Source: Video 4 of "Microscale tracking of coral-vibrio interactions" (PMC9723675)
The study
The authors keep 3-5 mm fragments of the coral Pocillopora damicornis in microfluidic chambers with controlled flow, light and temperature, expose them to the bacterial pathogen Vibrio coralliilyticus, and film host and bacteria.

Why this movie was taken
It follows a challenged fragment that already had a minor coenosarc (inter-polyp tissue) lesion, about 300 µm across, likely from handling. The lesion is not labelled in the frames supplied. DsRed-labelled V. coralliilyticus (about 10^8 cells/ml) flows in for 2 h, then filtered seawater. Single view, 4x: coral GFP (green in the paper, yellow in these frames), algal chlorophyll (red), DsRed bacteria (cyan), bright field showing the skeleton (grey to pinkish). The methods give one image per 15 min; the file has more frames, some repeated. The printed clock runs from about 1 min to 14 h 31 min; its offset from inoculation is not stated. Scale bar 200 µm.

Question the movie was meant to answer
Where are bacteria seen on a fragment with a pre-existing lesion, and what, if anything, changes in its tissue and polyps over time?

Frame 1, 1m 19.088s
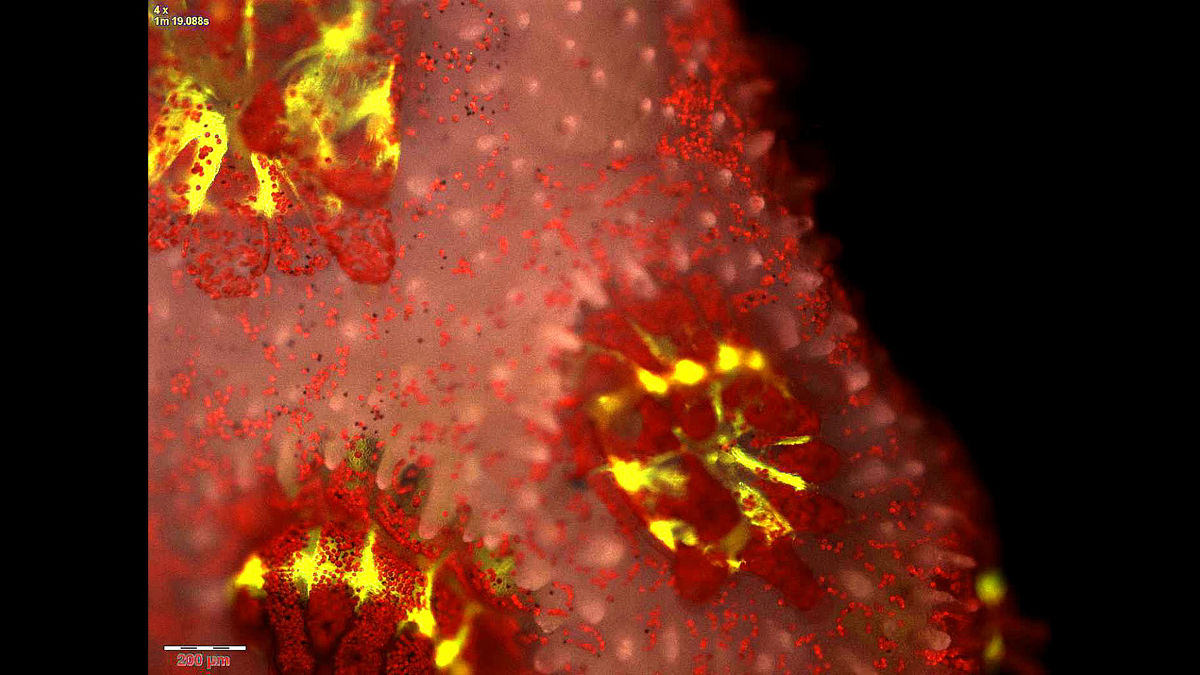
A fragment of *Pocillopora* is resting as a connected colony: three polyps sit in their skeletal cups, joined by coenosarc, the thin living sheet that covers the spiny aragonite between them and links their gastrovascular cavities. Symbiotic algae live inside the host's gastrodermal cells and pass photosynthate to them. Their chlorophyll packs the polyp walls and blunt tentacles, but appears as sharp single cells and small clusters across the coenosarc. Coral GFP is concentrated in radial bands and patches around the polyp mouths, so it marks oral tissue well and coenosarc poorly; its function is still debated.

One part of the coenosarc is already missing its algae. Between the upper polyp and the fragment's edge, a rounded area roughly 0.4 mm across has a curved, fairly sharp border, and skeletal spines stand clear inside it. This is probably the handling lesion, although chlorophyll alone cannot tell bare skeleton from a very thin host layer.

The outer epithelium and its mucus, stirred by cilia, normally keep microbes off, and *V. coralliilyticus* is thought to enter through the mouth or through tears in the tissue. The experiment asks whether this breach gives it a foothold. No DsRed bacteria are evident yet, on the tissue or in the water, though sparse cells could go undetected at 4x. The polyps look intact.

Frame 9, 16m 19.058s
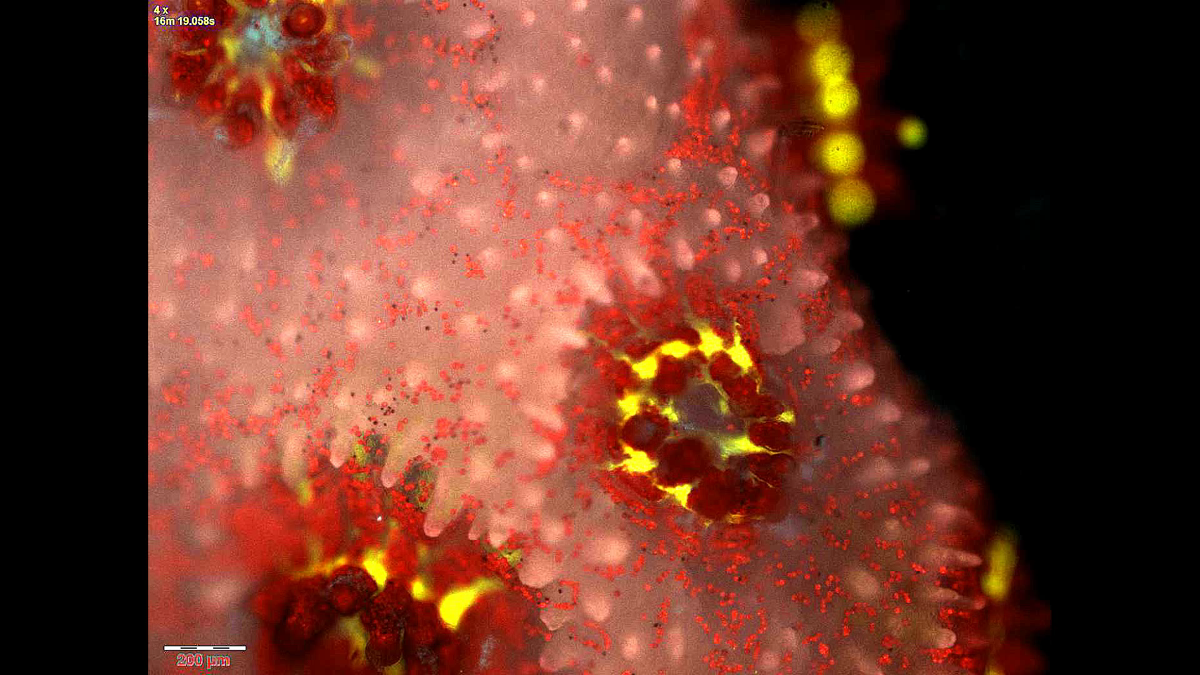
The polyps have changed posture within one 15-minute step, as expected of muscle working against fluid in the gastrovascular cavity. The upper polyp, whose blunt tentacles spread beyond its cup, is now a compact ring. The middle polyp has gathered its tentacles around a visible oral centre, and the lower one also looks more withdrawn. Contact with bacteria could trigger this: in similar chambers, polyps contract for about the first 20 minutes of inoculation (PMC6462045). Polyps also contract spontaneously. At the fragment's edge, defocused GFP spots with a chlorophyll haze are probably parts of a side-facing polyp that has extended.

A pale signal in the DsRed channel now sits at the upper polyp's mouth, with a fainter trace in the middle one. This is the first hint of bacteria, perhaps held in oral mucus or being drawn in by cilia, although scatter or autofluorescence is not excluded. The algae-free area near the fragment's edge keeps its shape, with at most a slight widening that refocusing could explain. No DsRed marks it, so the mouths gather signal before the breach does.

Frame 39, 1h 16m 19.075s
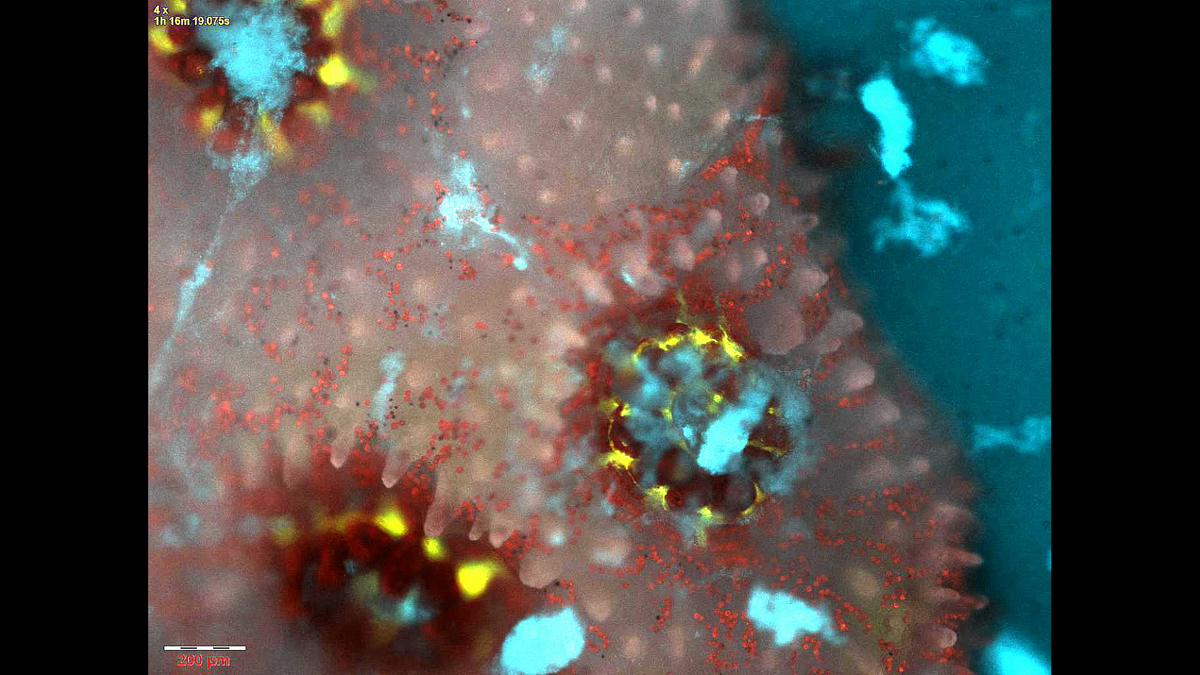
The lesion is widening while the coral gathers bacteria elsewhere. The algae-free area's radius has grown from about 0.27 to 0.36 mm since 16m, the sharp edge of the coenosarc drawing back until the gap almost reaches the fragment's margin. The retreat was under way by 46m, before any bacteria were visible along that edge, so wound contraction, tension in the sheet or dissolved factors may have started it. A first DsRed film lay on the exposed skeleton at 31m, and by 1h 16m a thin DsRed line follows the lesion's rim.

DsRed signal now fills the seawater as a haze, as expected of suspended *Vibrio*, and the heaviest deposits on the polyps lie over the oral discs of the upper and middle ones; the lower mouth carried a deposit at 46m but has lost most of it. A strand runs from the upper polyp across the coenosarc, and a clump between polyps has grown a tail. Such threads suggest bacteria bound in mucus. Spewing from the mouth is known in this system (PMC6462045), though stills cannot separate it from ingestion.

Dense aggregates also lie beyond the fragment, probably stuck to the chamber. The side-facing polyp has withdrawn, whereas the upper polyp has reopened, so there is no uniform retraction.

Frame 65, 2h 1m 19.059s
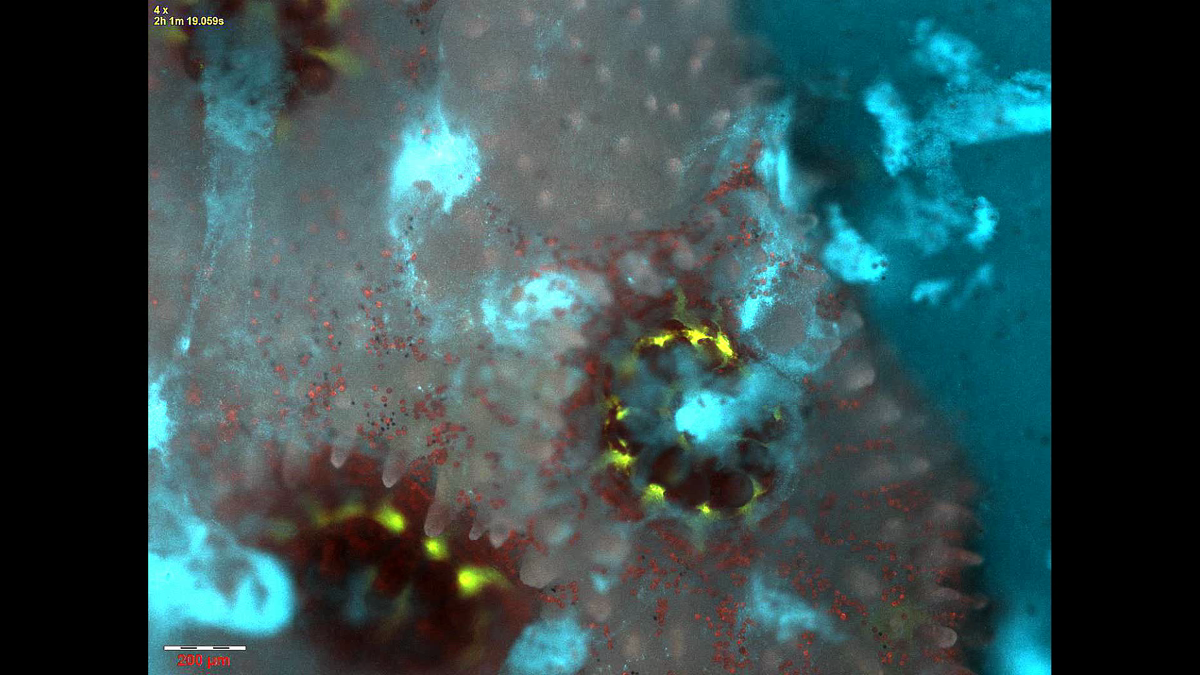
Bacteria are building up on the strip of coenosarc beside the lesion while the lesion keeps growing. The DsRed line along its rim has persisted and extended since 1h 16m, and the algae-free radius has reached about 0.41 mm. Between the lesion, the middle polyp and the fragment's edge, DsRed cover has risen from about 5,000 to 19,000 µm² in the last 15 minutes, spreading around the spines and among algae that are becoming sparse. Nearly two doublings in that time are too many for cell division alone, so capture of arriving cells or mucus must contribute, even if *Vibrio* is also multiplying there.

Mucus is probably being expelled as well. The strand from the upper polyp has broadened into a band, while its GFP-rich oral tissue has drawn back and dimmed. The clump between polyps has grown to about 200 µm, a mass over the middle polyp's mouth persists, and a large mass lies at the outer side of the lower cup.

Sharp algal cells are thinning across the coenosarc, most clearly beyond the middle polyp. Chlorophyll looks weaker across the whole field too, under the DsRed haze, so part of this fall is optical and bleaching cannot be inferred. The haze persists, so bacteria are still available for capture.

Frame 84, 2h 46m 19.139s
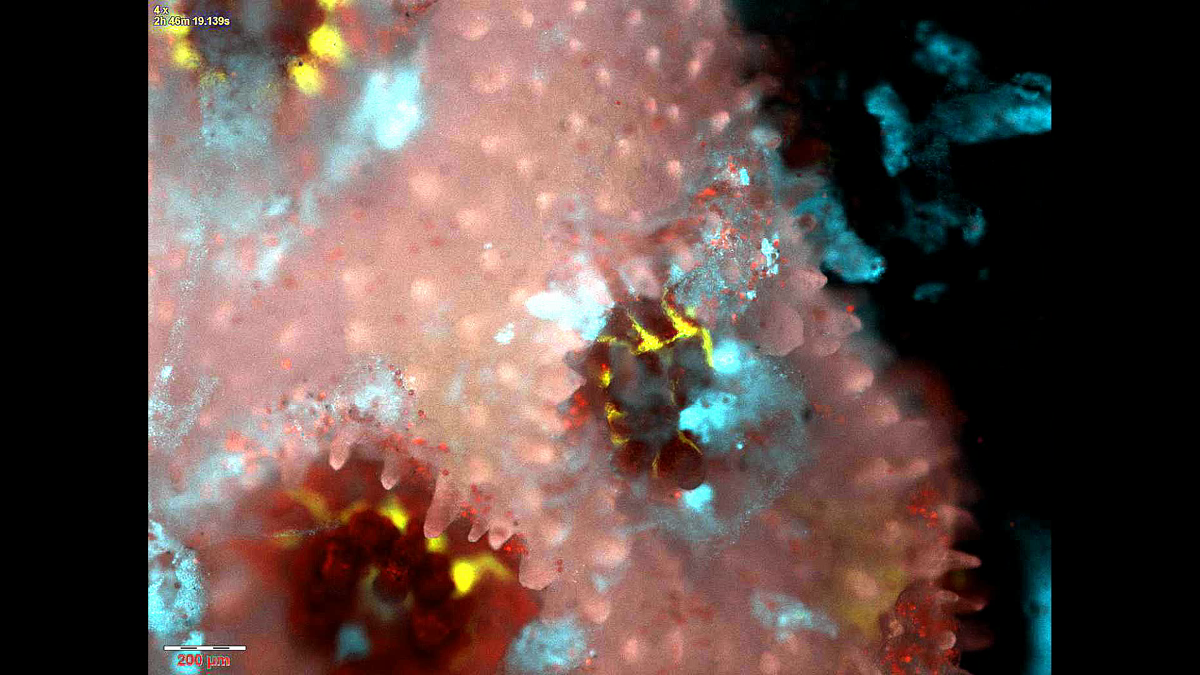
The coenosarc is being lost. Sharp algal cells have dropped between 2h 1m and 2h 46m by about 70% both between the upper and lower polyps and beyond the middle one, and the skeleton shows plainly through most of the inter-polyp surface. A few clusters remain on the lower polyp's rim, within the edge deposit and along the margin. Because the skeletal spines stay crisp, a simple focus shift does not explain this; the sheet has probably torn, retracted or lysed outward from the enlarging lesion. *Vibrio* proteases, tension from contracting polyps and handling injury could all contribute.

The bacteria peaked before this. DsRed cover beside the lesion rose to about 36,000 µm² at 2h 16m and had roughly halved by 2h 46m, as tissue and mucus came away. The suspended *Vibrio* have been flushed out, as expected from the switch to filtered seawater, leaving bacteria held on the coral or in aggregates fixed to the chamber. The clump between polyps has shrunk and moved toward the upper polyp.

Polyp chlorophyll is strong again, so the earlier field-wide dimming was not bleaching. The middle polyp has contracted, its bacterial mass now to one side, while the upper polyp's GFP-rich oral tissue has reappeared.

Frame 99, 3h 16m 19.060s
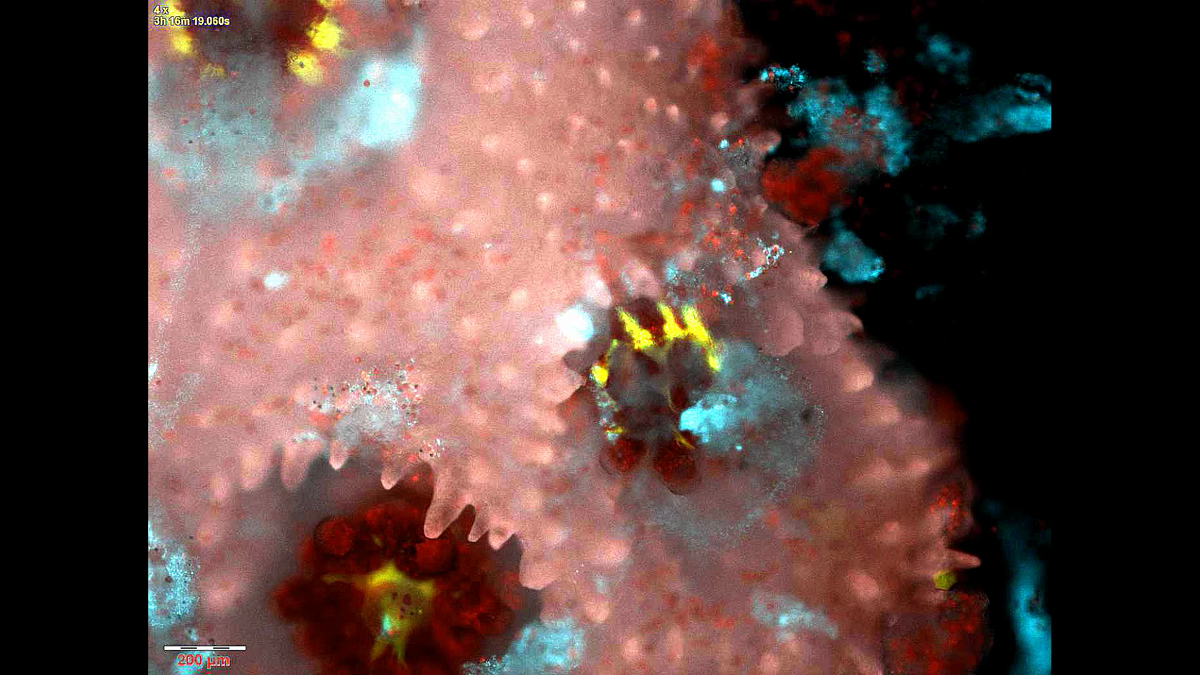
With the coenosarc largely gone, the polyps are becoming isolated units. The red-fluorescing specks now seen between the upper and lower polyps are blurred, although spine tips and small DsRed deposits there are sharp, so they are probably loose algae lying in another plane, not surviving coenosarc. The lacy deposit near the edge has thinned to fragments among a few algae, and two clumps beside the middle polyp are gone, yet a veil still covers that polyp's flank. Little suspended *Vibrio* remains to replace losses.

Beside the lesion, a lobed, algae-rich body emerged past the fragment's edge within 15 minutes, then shifted back along the margin. Its smooth outline and its place, where the side-facing polyp showed earlier, suggest that polyp, though rolled-up coenosarc is possible. Algae-like particles lie among bacterial aggregates just beyond it, which may be expelled symbionts or shed tissue.

The lower polyp has drawn in from its cup wall, then turned its GFP-rich oral disc toward us, with a little DsRed at the mouth. It is still moving actively; the open space around it fits loss of its coenosarc connection, although contraction alone could open that gap.

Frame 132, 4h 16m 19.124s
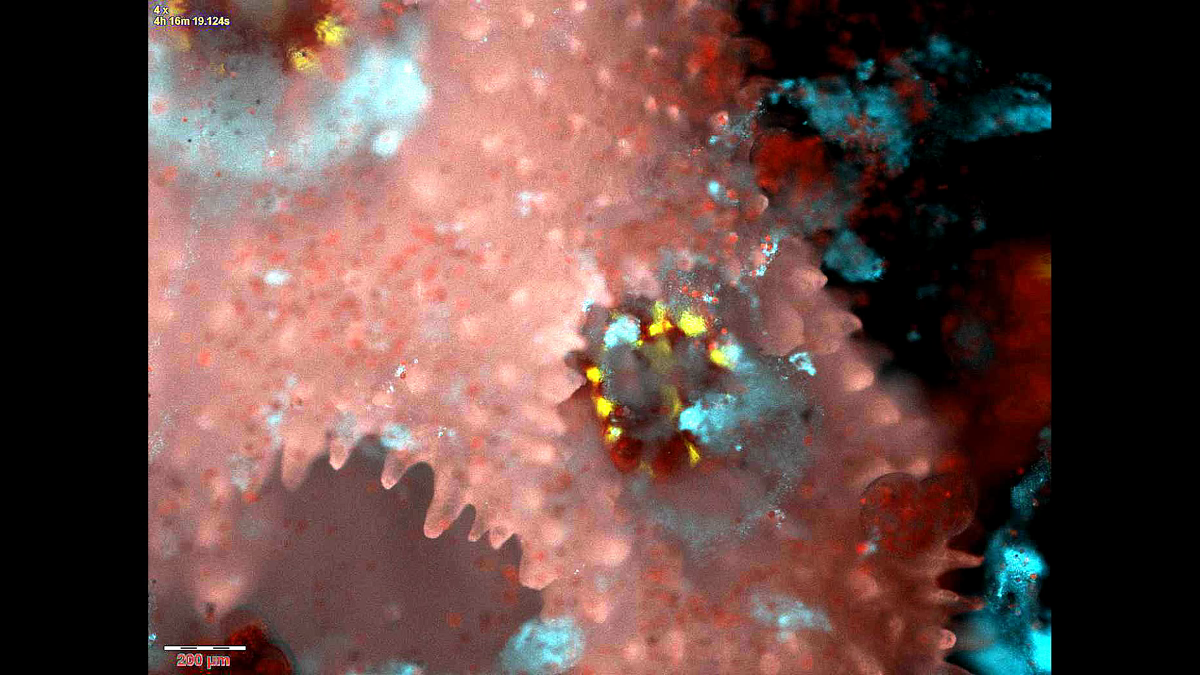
The lower polyp has come out of its cup as an intact unit. By 3h 31m it has tipped out toward the cup's outer side, with oral GFP and algae-packed tentacles preserved, and it trails a strand of algae and bacteria-bearing mucus back to the spiny rim. The strand is still there at 3h 46m; by 4h 1m it has gone and only an algae-rich part of the polyp shows at the cup's outer margin, leaving a nearly empty, spine-rimmed cavity. This order, coenosarc loss, separation and a last tether, resembles polyp bail-out, in which severing of the coenosarc is followed by separation of polyp tissue from skeleton (PMC4785229). Stress or *Vibrio* proteases could have triggered it.

At the fragment's edge, a smooth, lobed, algae-rich body about 280 µm wide now overlies the skeleton and creeps along it, while a defocused chlorophyll mass with faint GFP appears in the seawater beyond. Either could be loose or extended polyp tissue.

The middle polyp stays in its cup beneath its bacterial veil. Blurred algae also appear over the emptied cavity, where there is no coenosarc, so such specks are probably shed symbionts. The algae-speckled deposit on the emptied cup's rim has mostly gone.

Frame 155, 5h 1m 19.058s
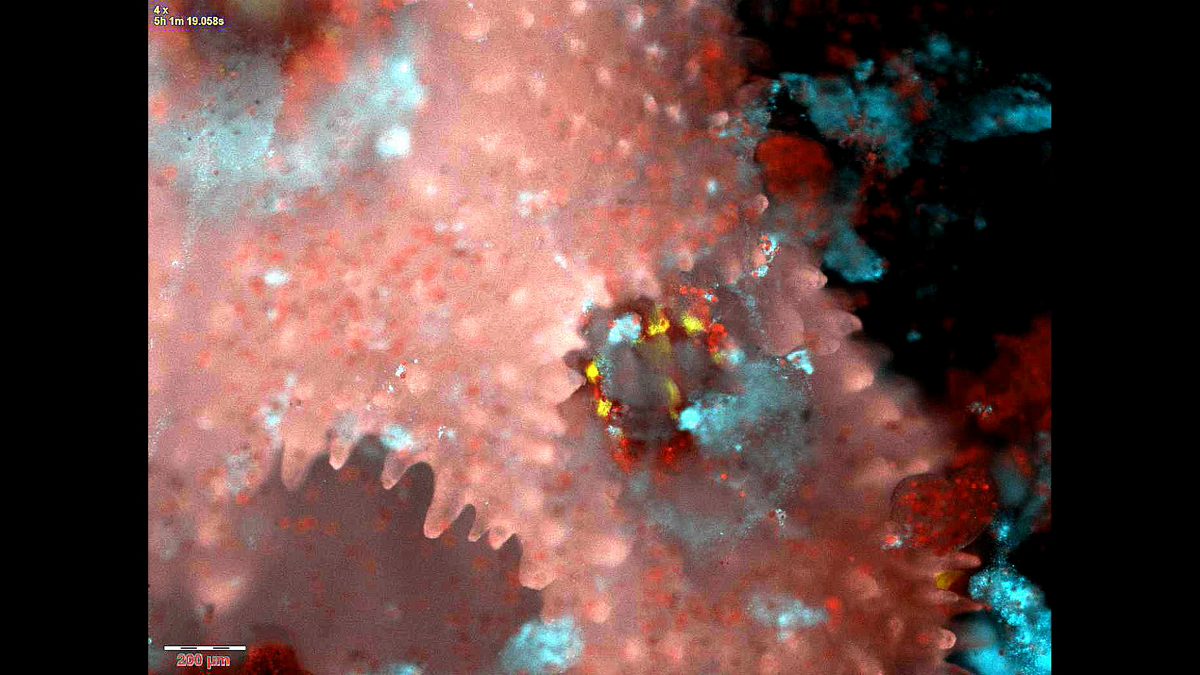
The middle polyp may now be losing tissue integrity. Its ring of GFP-rich oral tissue has lost several patches on the lower and outer sides, and the remaining chlorophyll looks like granular clusters instead of smooth tentacle walls. Contraction or a focus shift could contribute. Its bacterial veil has barely moved, so a new surge of surface *Vibrio* is not needed; proteases or the polyp's own detachment response are possible causes.

The upper polyp, also beside the enlarged lesion, has lost most of its visible GFP over the same hour. Retraction or defocus could hide it, but two neighbours fading together after the coenosarc has gone also fits tissue failure.

At the fragment's edge, the lobed, algae-rich body has become more compact and shifted about 60 µm outward. A second chlorophyll-rich body further up the margin now looks rounder. Detached coral tissue often rounds up, and ciliated pieces can move, so loose tissue now seems likelier than a side-facing polyp for the lobed body. A GFP patch between nearby spines might be displaced oral tissue. The lower cup remains empty, and the skeleton between polyps stays bare apart from scattered, blurred algae.

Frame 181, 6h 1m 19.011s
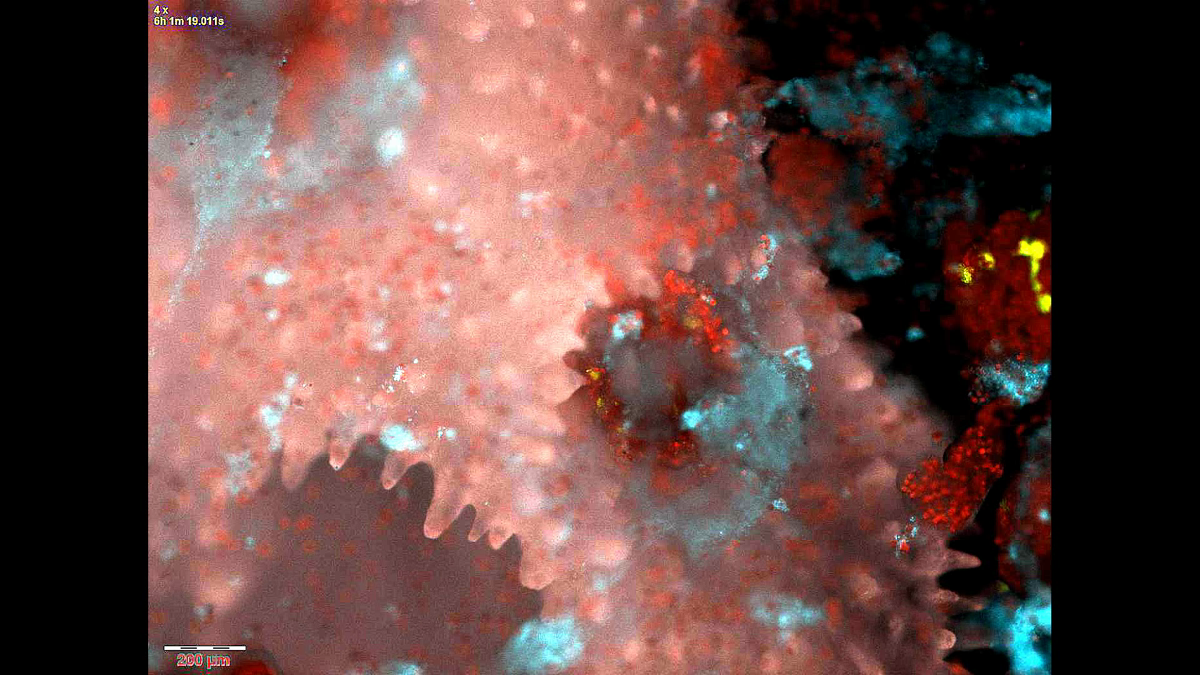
Tissue at the fragment's edge now looks like part of a larger detaching piece, probably including a polyp. By 5h 31m, an algae-rich mass with bright GFP patches, typical here of oral tissue, has come into view in the seawater. The lobed body has stretched toward it through a narrow, chlorophyll-bearing neck, so calling that body loose may have been premature, although overlap could mimic a connection. Nearby spines stand bare, and the GFP patch between them has gone. By 6h 1m the mass has shifted outward, while the lobed body has narrowed and its smooth outline has become knobbly with algal clusters, suggesting its epithelium is failing or contracting. DsRed aggregates touch both, but contact does not prove cause.

The middle polyp has continued to decline: its GFP ring is down to faint traces and its algae form discrete granules, which favours tissue breakdown over simple contraction. Its bacterial veil persists without clear spread. The coenosarc has not returned; its skeleton carries only blurred, unmoving algae, probably shed. Small DsRed patches on the emptied cup's rim have begun to enlarge in place although no suspended bacteria are visible.

